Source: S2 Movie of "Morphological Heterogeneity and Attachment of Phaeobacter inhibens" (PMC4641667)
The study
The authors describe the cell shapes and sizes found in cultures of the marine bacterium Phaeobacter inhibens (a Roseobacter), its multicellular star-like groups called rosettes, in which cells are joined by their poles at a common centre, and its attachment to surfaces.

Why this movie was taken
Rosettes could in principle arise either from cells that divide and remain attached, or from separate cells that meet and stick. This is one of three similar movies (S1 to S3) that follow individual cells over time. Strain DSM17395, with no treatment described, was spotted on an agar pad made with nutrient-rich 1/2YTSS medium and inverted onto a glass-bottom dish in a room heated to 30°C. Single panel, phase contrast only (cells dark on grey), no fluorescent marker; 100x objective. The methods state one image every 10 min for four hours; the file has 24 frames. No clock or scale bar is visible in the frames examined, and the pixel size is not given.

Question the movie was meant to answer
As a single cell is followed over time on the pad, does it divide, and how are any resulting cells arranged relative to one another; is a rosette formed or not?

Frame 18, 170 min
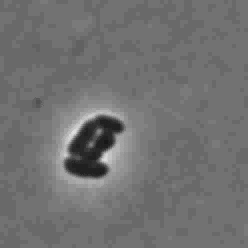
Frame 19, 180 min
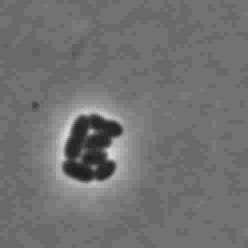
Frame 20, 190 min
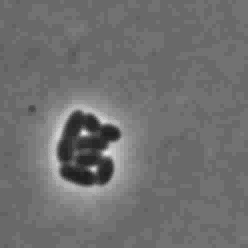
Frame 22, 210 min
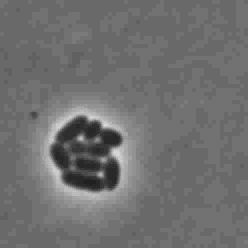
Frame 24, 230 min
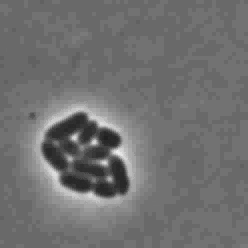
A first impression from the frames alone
Unequal divisions may be oriented, with the half inheriting the older pole being the larger. Frames: three outer-cell divisions are visibly unequal. These are the larger outer cell (about 180 min), the smaller outer cell (about 180-190 min) and the long daughter of the larger outer cell (220-230 min), whose halves look strongly unequal. Inference: if pole ages are traced through the slide at 60-90 min and the swings at 120-150 min, the larger half carries the older pole each time, and the short half forms beside the most recent septum. The notes record unequal sisters but not a consistent direction. Established: unequal daughters and polar asymmetry occur in other alphaproteobacteria, including Caulobacter and Agrobacterium. An oriented asymmetry would mean division placement reads pole identity, which could matter for where a holdfast-like adhesin is placed. Only three divisions in one clone support this, pole ages are inferred, and crowding at one end is a confounder.

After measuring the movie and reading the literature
Older end often, not always, gets more
In three small clones of a marine bacterium, the half keeping the older cell end was clearly the bigger one in 12 of 24 divisions and clearly the smaller in 3, a weak tendency that fades when each division is measured at its least favourable frame.

A rod-shaped bacterium has an older pole and a pole made at its last division. In Caulobacter the older-pole half is larger and carries the adhesive. From three divisions in one clone, the first reader proposed the same for Phaeobacter inhibens.

The test that would decide it, a pole-age marker on isolated cells, cannot be run on these movies. The tests I could run are mixed.

Seen: the three divisions are unequal, with older/newer area ratios of 1.75 (frame 19), 1.37 (frame 20, down to 1.15 at 21) and 1.59 (frame 24). Inferred: pole ages, by assuming each cell takes the smaller rotation.

I traced 24 divisions in S1-S3. The older-pole half was clearly larger in 12, clearly smaller in 3 and similar in 9; the geometric mean was 1.26, leaning the same way in each movie. Treating the six sister lineages as units gives p=0.031. But at each division's least favourable frame the count is 11 to 4, the mean 1.16, and nothing is significant (lineage p=0.219). Without the three founding cases it is 9 to 3 (p=0.065), or 9 to 4 (p=0.296) at those frames. Tracing was unblinded.

The best support comes from the six second divisions, before much crowding: four clearly older-larger, none clearly reversed. The four largest imbalances are also older-larger, but the fifth is a reversal.

Crowding was the named confounder. The larger half had the less crowded tip in 8 of 11 decidable cases and the more outward tip in 6 of 12; pole age scores 12 of 15. A model with both leaves an older-pole effect of 1.28 (1.06-1.56), at chosen frames. Yet all three reversals (0.56, 0.66, 0.69) put the larger, newer-pole half on the less crowded, outer side, so surroundings may well contribute.

A strict rule is excluded. A loose bias is about even odds. That division reads pole identity, or places adhesin, is untested.

The paper does not discuss sister size or pole age. Its Fig 3 pictures a long septate cell with stained pole on the large half and a small bud opposite; Fig 4A shows similar cells and a contrary one. S1 and S2 Figs add nothing on this.

The nearest paper opened, PMC12130487, gives the larger old-pole cell in Caulobacter relatives and one-sided elongation in Rhodobacter capsulatus; D. shibae mixes fission and budding. What is left as new is a tentative lean in three P. inhibens clones. Times are approximate because area jumps together in all movies.

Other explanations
1. Unoriented unequal division; the lean is chance, shared lineage, frame choice and unblinded tracing. For: no significance at least favourable frames, marginal without the founding cases. Against: same direction in 3 of 3 movies, 0 of 6 clear reversals among second divisions. About 25%.
2. Crowding or free-end geometry. Tested after the event. The larger half has the less crowded tip in 8 of 11 decidable unequal divisions (p=0.23, correlation 0.33) and the more outward tip in 6 of 12 (p=1.0); older pole scores 12 of 15. For: all three reversals have the newer-pole half less crowded and further out; where the older tip was more crowded, the older half was larger in only 3 of 6. Against: S1 right cell (2.17) and S3 RU (2.7) are older-larger despite the more crowded older tip. The surroundings were measured at or after division, not before. About 20% as main cause; may act together with pole age.
3. Measurement artefact. For: one S2 cell runs from 2.2 to 1.15 between frames, another from 0.56 to 0.87. Against: ratios above 2 in S1 and S3 are plain by eye and stable to threshold and jitter. About 5%.
4. Strict rule: excluded by 3 clear reversals and 9 similar divisions, unless several traces are wrong. Under 5%.
5. Budding from either pole, as in Dinoroseobacter shibae: fits the reversals, compatible with a bias, untestable without a marker.

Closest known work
Nearest: PMC12130487 (opened at passages). Same: in Caulobacter and Asticcacaulis the old pole forms the larger stalked cell. Rhodobacter capsulatus, in the same order as Phaeobacter, elongates from midcell to one side. Differs: other species, labelled wall; no Phaeobacter passage surfaced and sister size was not its test in what I read.
PMC11134071 (opened at passages): Caulobacter stalked/swarmer length ratio reaches about 1.2, tightly controlled. Same direction; here the spread is wider (0.56-2.92, by area).
PMC4046655 (opened at passages): D. shibae, a Roseobacter; small cells by binary fission, large cells by budding from one or both poles. Same: mixed division modes. Differs: pole age not tied to size in the passages read.
PMC3834844 (D. shibae morphology paper): tried, not available.
PMC12363192 (opened by word search): no relevant Phaeobacter passage.
PMC6315104 (abstract only): Rhodobacter sphaeroides divides symmetrically.
Left as new: only a tentative older-pole lean in P. inhibens, with exceptions.

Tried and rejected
- Strict older-pole rule: rejected, 3 clear reversals and 9 similar of 24.
- Frame choice: I had used frames favouring the claim for some divisions (S2 top cell 1.37 not 1.15; S2 left inner cell 0.87 not 0.75). Least favourable frames remove significance. That set still leaves out S1 left at frame 11 (0.66), whose cut missed the neck; frame 12 gives 1.22-1.4 (26's method, 33).
- S2 top cell 2.2 at frame 19: bad cut of touching cells.
- One S1 pair entered newer/older; corrected to 0.56 in a check.
- My earlier statement that the five largest imbalances were all older-larger was wrong: the fifth is the S1 0.56 reversal.
- Outward position as predictor: 6 of 12, no support. Tip crowding: 8 of 11, not significant but not excluded.
- S1 right-hand long cell at frames 20-21: not separable, left out. Founder divisions: pole ages unknown, left out.
- Less certain traces: S1 left lineage after the rearrangement at frames 13-14 (carries two of three reversals), S3 upper-left cell at frame 24 (the third), and S2 upper inner-right cell (1.29, in favour).

